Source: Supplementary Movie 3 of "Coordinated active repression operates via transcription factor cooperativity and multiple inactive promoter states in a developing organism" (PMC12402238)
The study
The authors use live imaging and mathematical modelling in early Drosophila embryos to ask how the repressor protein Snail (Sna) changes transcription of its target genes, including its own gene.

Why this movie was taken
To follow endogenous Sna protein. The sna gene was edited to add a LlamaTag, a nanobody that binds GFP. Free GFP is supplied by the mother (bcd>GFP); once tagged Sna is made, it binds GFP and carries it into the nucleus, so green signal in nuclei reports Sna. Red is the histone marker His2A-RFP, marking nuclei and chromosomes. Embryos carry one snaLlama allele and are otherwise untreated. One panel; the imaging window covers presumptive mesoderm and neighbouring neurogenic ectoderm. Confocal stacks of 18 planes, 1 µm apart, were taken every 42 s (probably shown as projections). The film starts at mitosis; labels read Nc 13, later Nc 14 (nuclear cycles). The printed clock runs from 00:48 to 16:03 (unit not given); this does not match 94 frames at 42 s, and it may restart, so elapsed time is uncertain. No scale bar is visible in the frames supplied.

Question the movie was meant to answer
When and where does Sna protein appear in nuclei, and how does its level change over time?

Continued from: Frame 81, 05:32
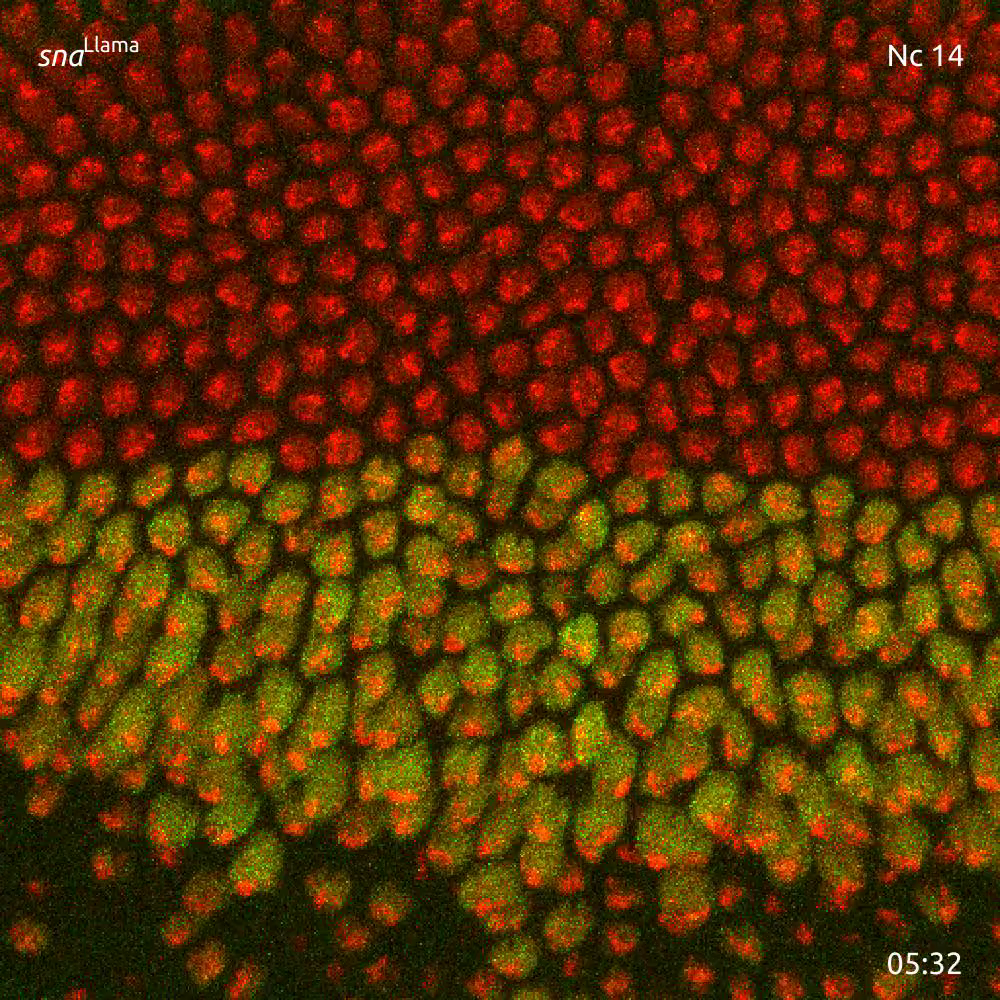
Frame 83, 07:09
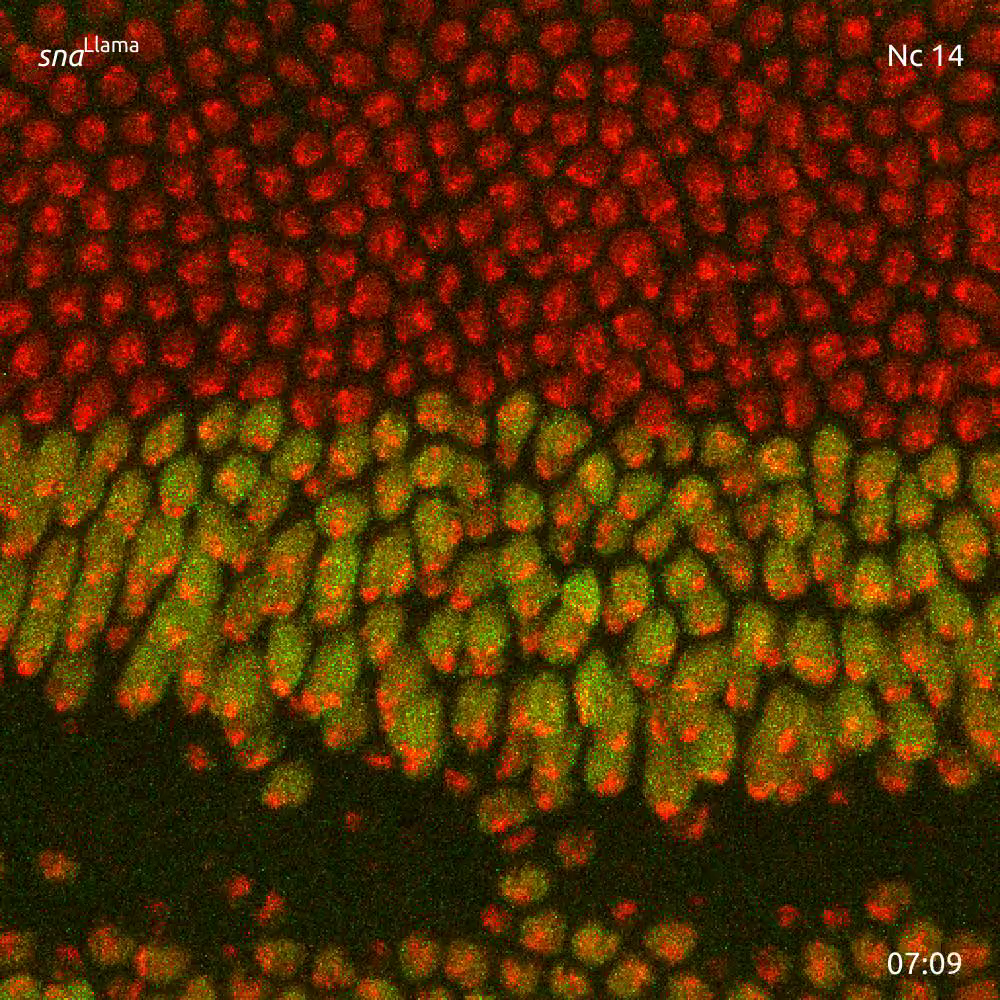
The ventral furrow is deepening and extending along the mesoderm. The gap opened first at one end, but by 07:09 it is also nearly clear of nuclei at the other, as most remaining midline nuclei pass below the imaged depth. Sna-positive nuclei now line its far side, so the invaginating strip has mesoderm on both flanks.

The near-side nuclei become more slanted and teardrop-shaped, many with His2A-RFP patches at the end facing the furrow. Some border-row nuclei now lengthen too, suggesting that tension spreads laterally as midline apices constrict. This probably reflects actomyosin pull transmitted through adherens junctions, unlabelled here.

Both flanks and the ectoderm shift in the same direction, even carrying the near border away from the furrow. That suggests the embryo is rolling or drifting, so closure cannot be judged from position alone. The Sna border travels intact, and nuclear GFP stays strong with no clear change, so Sna persists while these cells fold.

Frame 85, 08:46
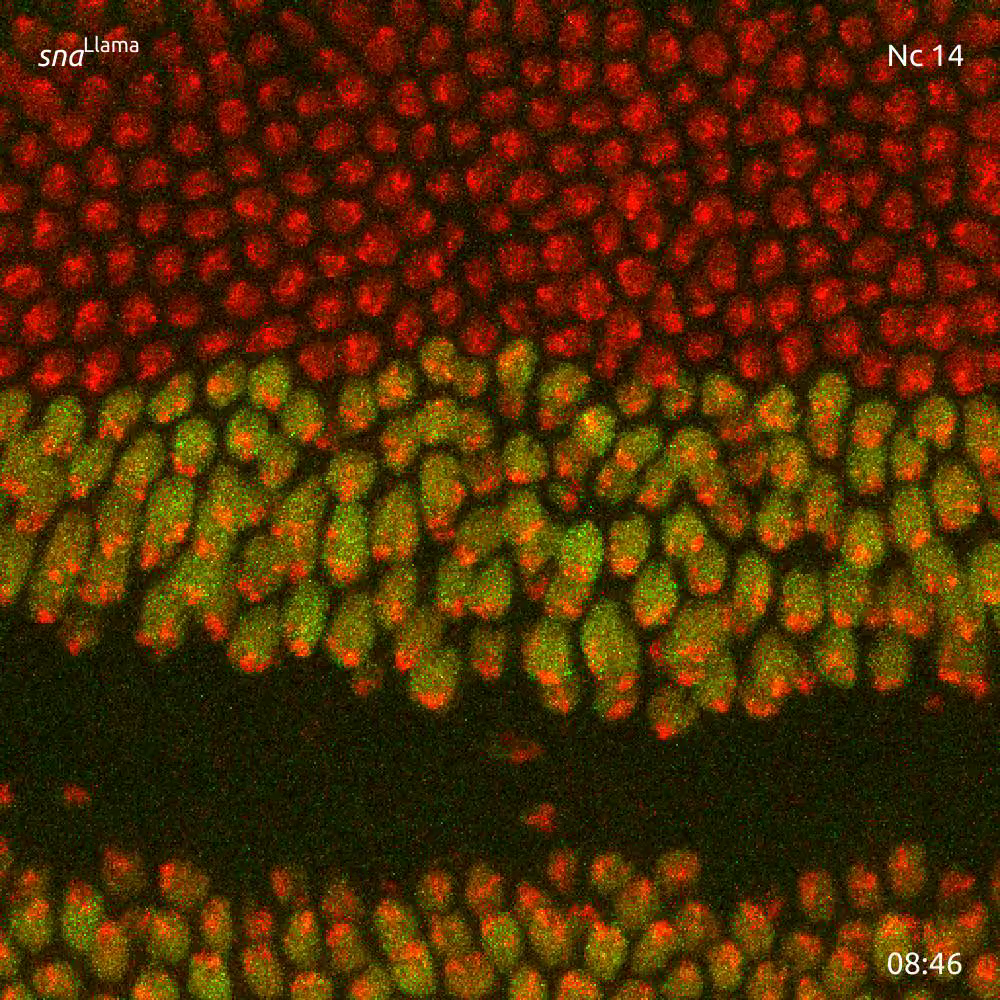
The ventral furrow is still taking in mesoderm, and it has now cleared the midline of nuclei along almost the whole strip. The last Sna-positive nuclei bridging the gap sink from view mostly by 07:58, leaving only a few His2A-RFP patches. Inner-row nuclei then drop out too, so the near mesoderm strip narrows.

The two flanks also converge slightly. The whole tissue keeps drifting together, but the far-flank nuclei move about half as far again as the near border, shortening the distance between them by less than one nuclear diameter. The gap nonetheless stays wide, so nuclei are probably descending faster than the flanks close over them. Long, slanted nuclei at the end where the furrow opened first now look shorter, perhaps because they are tipping into depth.

Nuclear GFP stays strong, with no change beyond image noise, and the ectoderm remains low beside the sharp border. Sna therefore persists in cells still visible, but its level in internalized cells can no longer be followed.

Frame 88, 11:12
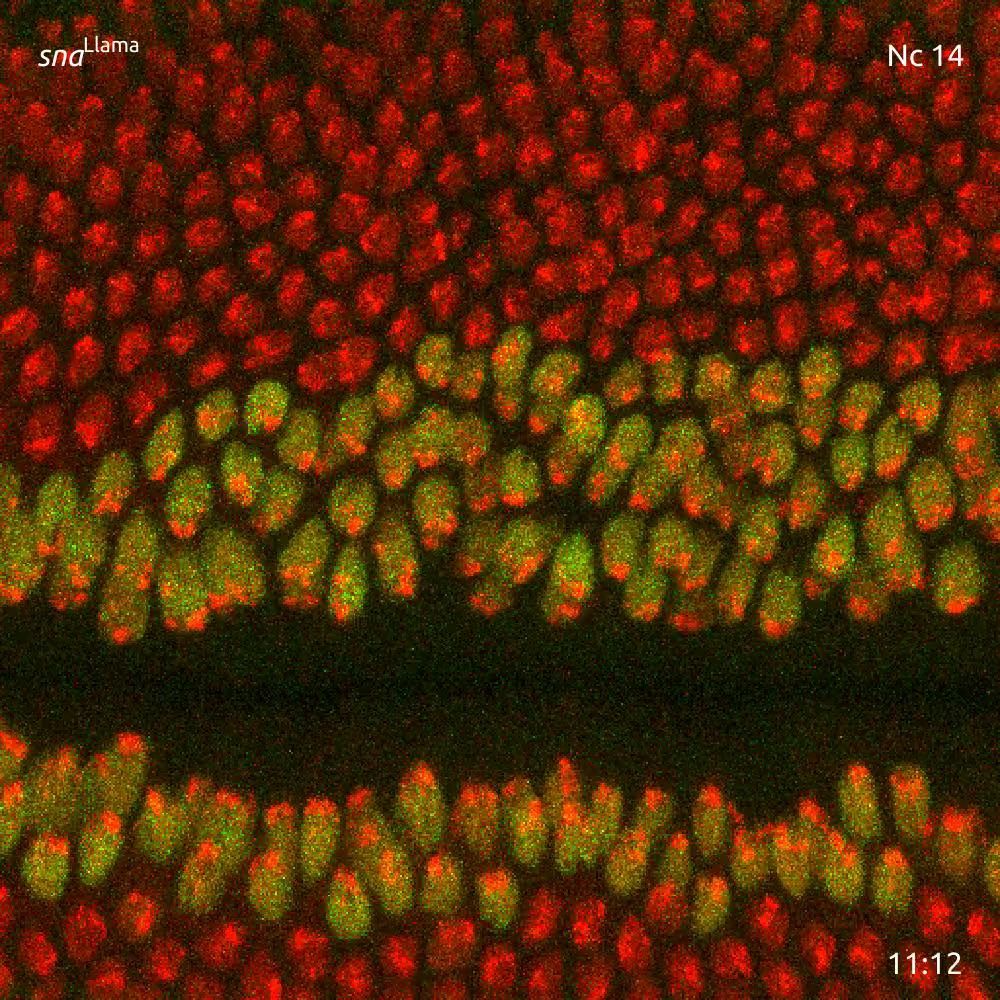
The ventral furrow is now closing as well as sinking: the far mesoderm flank moves steadily toward the midline and brings the opposite ectoderm into view by 10:23. Its low-GFP nuclei abut Sna-positive ones in another sharp border, so both edges of the Sna domain are visible. The near border drifts only slightly away in its middle, while at the end where furrowing began it bends toward the furrow, with ectoderm following. The balance has therefore shifted since 08:46, with the flanks now closing the gap faster than nuclear loss widens it.

Far-flank nuclei lengthen, with His2A-RFP patches facing the furrow, mirroring the near flank. Both sides are thus probably being drawn apex-first into the fold. A darker line, lacking even cytoplasmic haze, starts at the early-furrowing end and spans the gap by 11:12; it is probably the groove itself.

Nuclear GFP shows no clear change. Ectodermal nuclei carried toward the furrow stay low, so Sna state travels with each cell.

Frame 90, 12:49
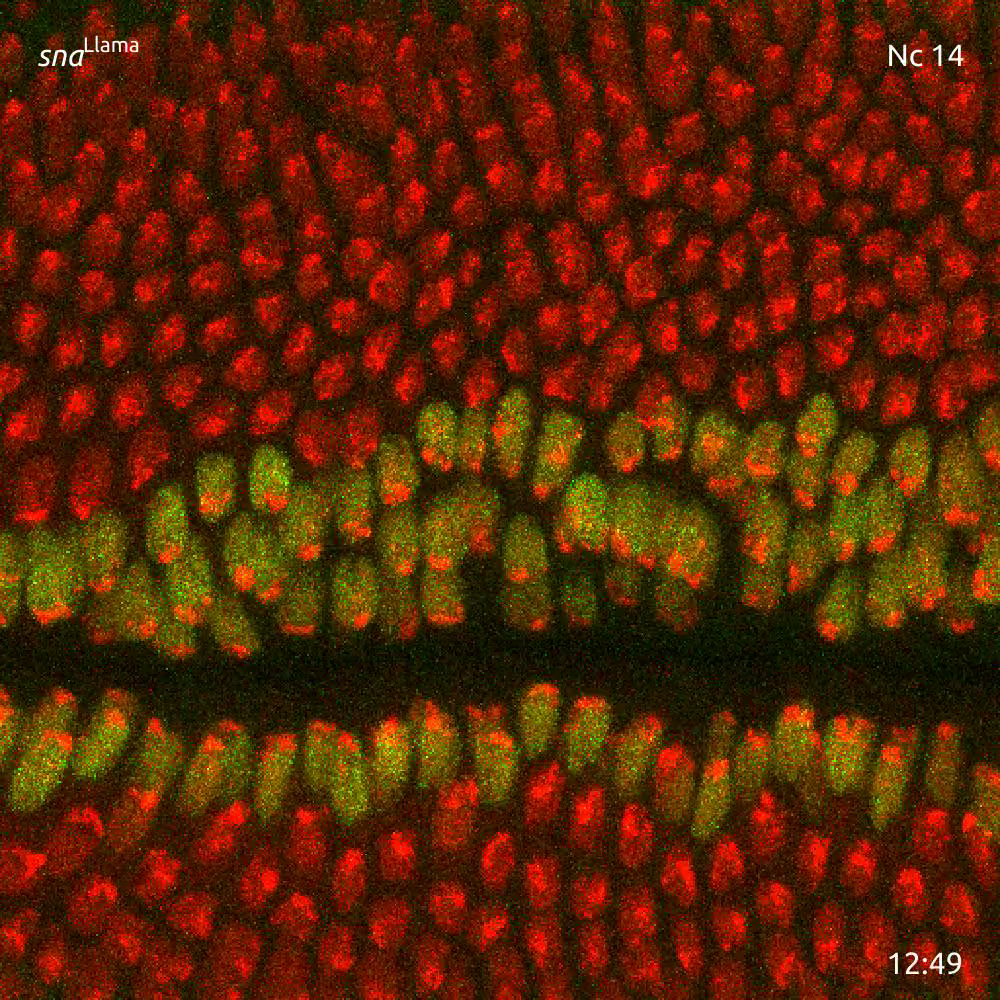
The embryo is now pulling both flanks of the mesoderm into the ventral furrow, and the ectoderm follows. At 11:12 the near Sna border was mostly still; it now advances along its full length, though the far border still moves faster. The distance between borders falls by roughly three-tenths, too much for rolling or drift alone, and the gap around the groove narrows by about half.

The near mesoderm's inner edge barely advances while its outer border closes in, and the far strip thins to about one row in places. Sna-positive cells are therefore going down the fold as others move up behind. Several inner nuclei dim in both GFP and His2A-RFP, which fits sinking out of range rather than Sna loss.

Many ectodermal nuclei farther from the near border become elongated toward the furrow. The ectoderm may be stretched by the invaginating mesoderm through adherens junctions, though oblique viewing may contribute. In other work the ectoderm accelerates toward the ventral midline together with mesoderm invagination, and it may also push (PMC9081377); this movie cannot separate pull from push. Sna stays high in visible mesoderm, and both borders hold during this rapid flow.

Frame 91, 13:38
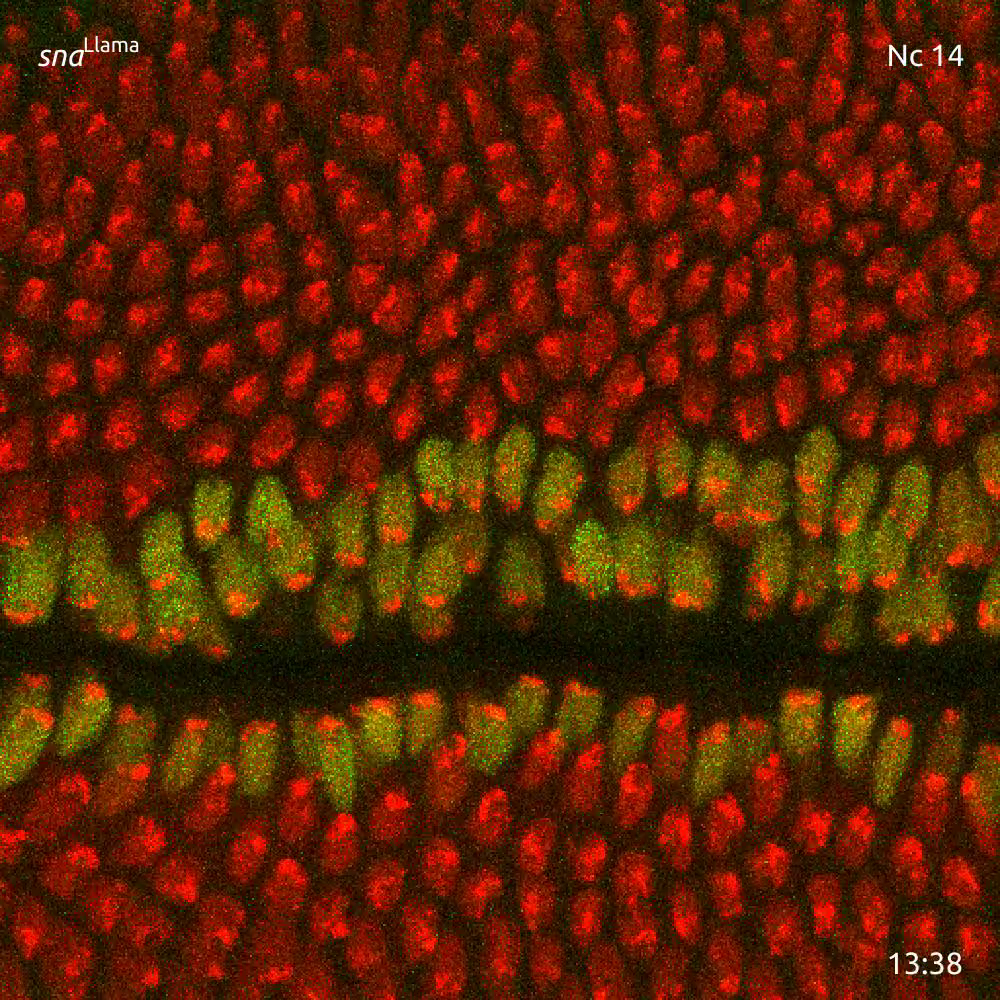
The embryo keeps feeding mesoderm into the ventral furrow, and Sna-positive nuclei drop out of range while the flanks deliver new ones. Both Sna borders now advance at about the same pace, and the distance between them falls by roughly another sixth. The dark gap around the groove narrows by a similar fraction overall, though not in the middle: there the near strip loses most of its innermost row, whose nuclei were already dim at 12:49, leaving about two rows. Descent and supply are therefore close to balanced mid-furrow, while supply leads elsewhere. Ongoing invagination probably draws the flanks in through adherens junctions, as ectoderm moves with them.

At the end where furrowing began, nuclei on both flanks also slide along the furrow, away from the middle. This could be early axial stretching, or drift over the curved surface.

Remaining mesoderm nuclei keep strong GFP. On the far border, one low-GFP nucleus is carried level with Sna-positive neighbours but stays low, so proximity alone does not quickly change its Sna state.

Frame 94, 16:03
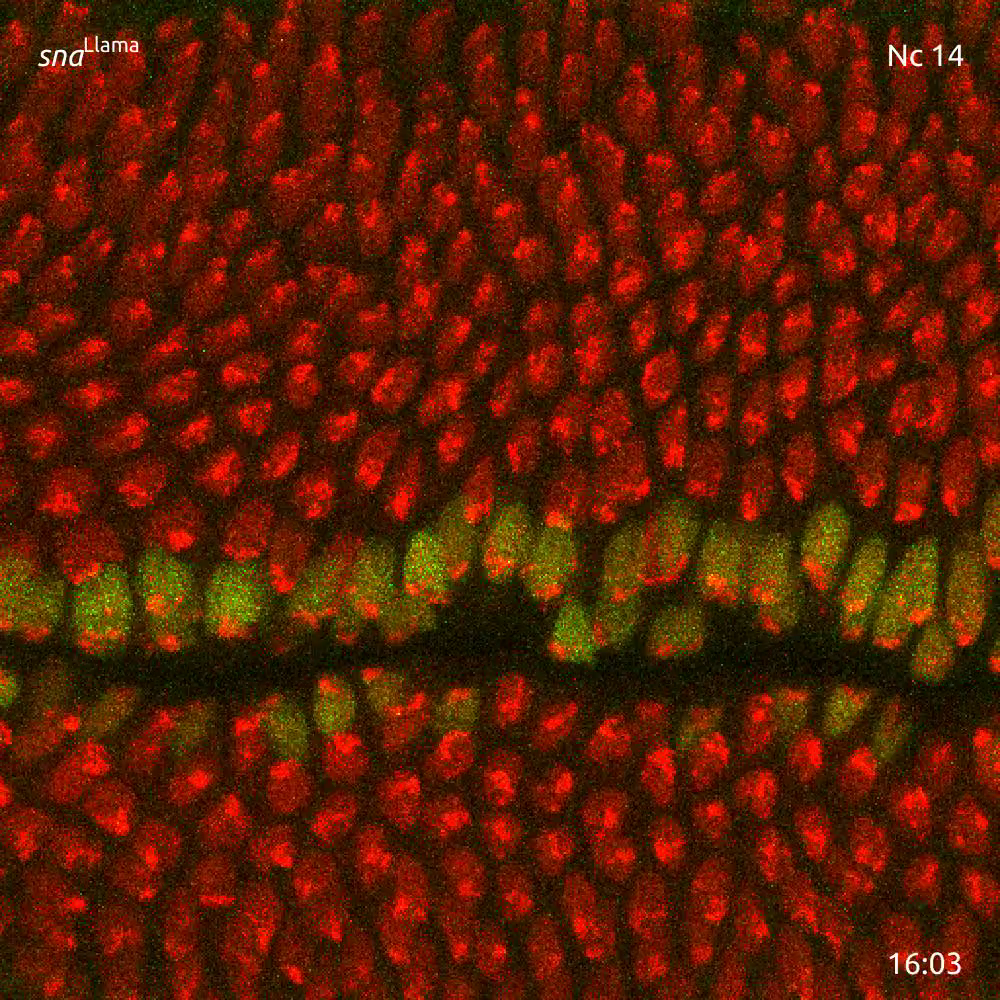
The embryo has taken in most of its visible mesoderm, and ectoderm from the far flank has reached the furrow's lip. Far-flank Sna-positive nuclei dim and drop out one by one, leaving a broken row, so low-GFP nuclei now face the groove directly along its middle. On the near side, two or so rows thin to about one. The distance between Sna borders falls by roughly two-fifths, and this time the dark gap narrows along its whole length, most in the middle, ending almost even from end to end. Supply from the flanks now outpaces descent.

Nuclei also spread along the furrow, sliding up to about two nuclear diameters toward the early end but slightly the opposite way at the other, so the visible strip lengthens by roughly a tenth; ectodermal nuclei near the early end become slanted. This favours axial stretching over drift, perhaps early germband extension.

Sna stays strong in the remaining near-flank nuclei, and ectoderm at the groove stays low. The far flank's fading GFP therefore probably marks internalization. Overall, Sna appears weakly in cycle 13, returns after mitosis, builds into a sharp domain in cycle 14, and persists in visible cells through invagination.

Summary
Sna is made in presumptive mesoderm, and its LlamaTag carries maternal GFP into nuclei. The clock wraps after an hour and spans about 75 minutes; 94 frames at the stated 42 s would span about 65, so durations are approximate. Nuclei divide from 00:48 to about 02:25, then swell in cycle 13. A trace of graded nuclear Sna appears at 03:14, is clear on one side by 04:02, plateaus near 06:28 and strengthens modestly to about 12:56. Mitosis empties nuclei by 15:22, while the cytoplasmic haze brightens on the mesoderm side and keeps that gradient. Nuclei refill from it at 18:36–20:13 in the same graded domain, probably mostly by re-import. Nuclear Sna climbs slowly until 30:44, rises by about half by 37:13, dips slightly in interior nuclei around 46:55, then rises again. Edge nuclei join the high-Sna state almost in place, while the faint Sna in the row beside them fades, making the border nearly one nucleus wide by 59:52. Known work links Dorsal and Twist to *sna* activation, and Twist and Sna to apical constriction. The mesoderm begins sinking soon after the hour; by the second 16:03 most of it is internalized and far-flank ectoderm reaches the groove. Visible mesoderm still holds Sna.

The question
The movie answers where clearly, and when and how much only partly. Sna accumulates in mesoderm nuclei: graded over about five rows at 30:44, sharply bounded by 59:52 and 07:09 after the hour, with both borders visible from 10:23. Detectable onset is 03:14–04:02 in cycle 13, within two minutes of telophase; 17:48 shows the mitotic loss from nuclei. The level then recovers, climbs slowly, rises steeply and persists to 16:03, with one shallow interior dip but no lasting fall in nuclei that stay in view. The true onset could precede detection. Free GFP may limit the late signal, only one allele is tagged, nuclear shape changes alter the projected signal, and folding removes nuclei from range. The movie therefore cannot isolate self-repression.

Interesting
Sna spilled in mitosis stays local: the cytoplasmic haze becomes graded at 14:33–17:48 and drains as nuclei refill at 18:36–20:13. Shared cytoplasm therefore does not erase the domain. I am fairly sure of the pattern; surviving mRNA could add to the refill. Photoconvert a tagged Sna before division, or block translation acutely.

Border nuclei diverge: the outermost mesoderm row climbs through intermediate levels (30:44–59:52) while the adjacent ectodermal row gains a little and then loses about a third of it (50:10–59:52). This suggests a slow, switch-like decision. I am fairly sure of the divergence, less of its mechanism. Track single nuclei with *sna*-MS2 and labelled Dorsal or Twist, and test embryos with altered Dorsal dose or lacking Sna repressor function.

Protein and transcription look out of phase. In the study's *sna*-MS2 movie, another embryo, foci are brightest early in cycle 14 and fade as Sna protein here rises steeply (30:44–37:13). Delayed translation followed by negative feedback would fit, but MS2 detection and embryo differences limit confidence to moderate. Image *sna*-MS2 and LlamaTagged Sna in one embryo, with and without Sna sites in the *sna* enhancers.

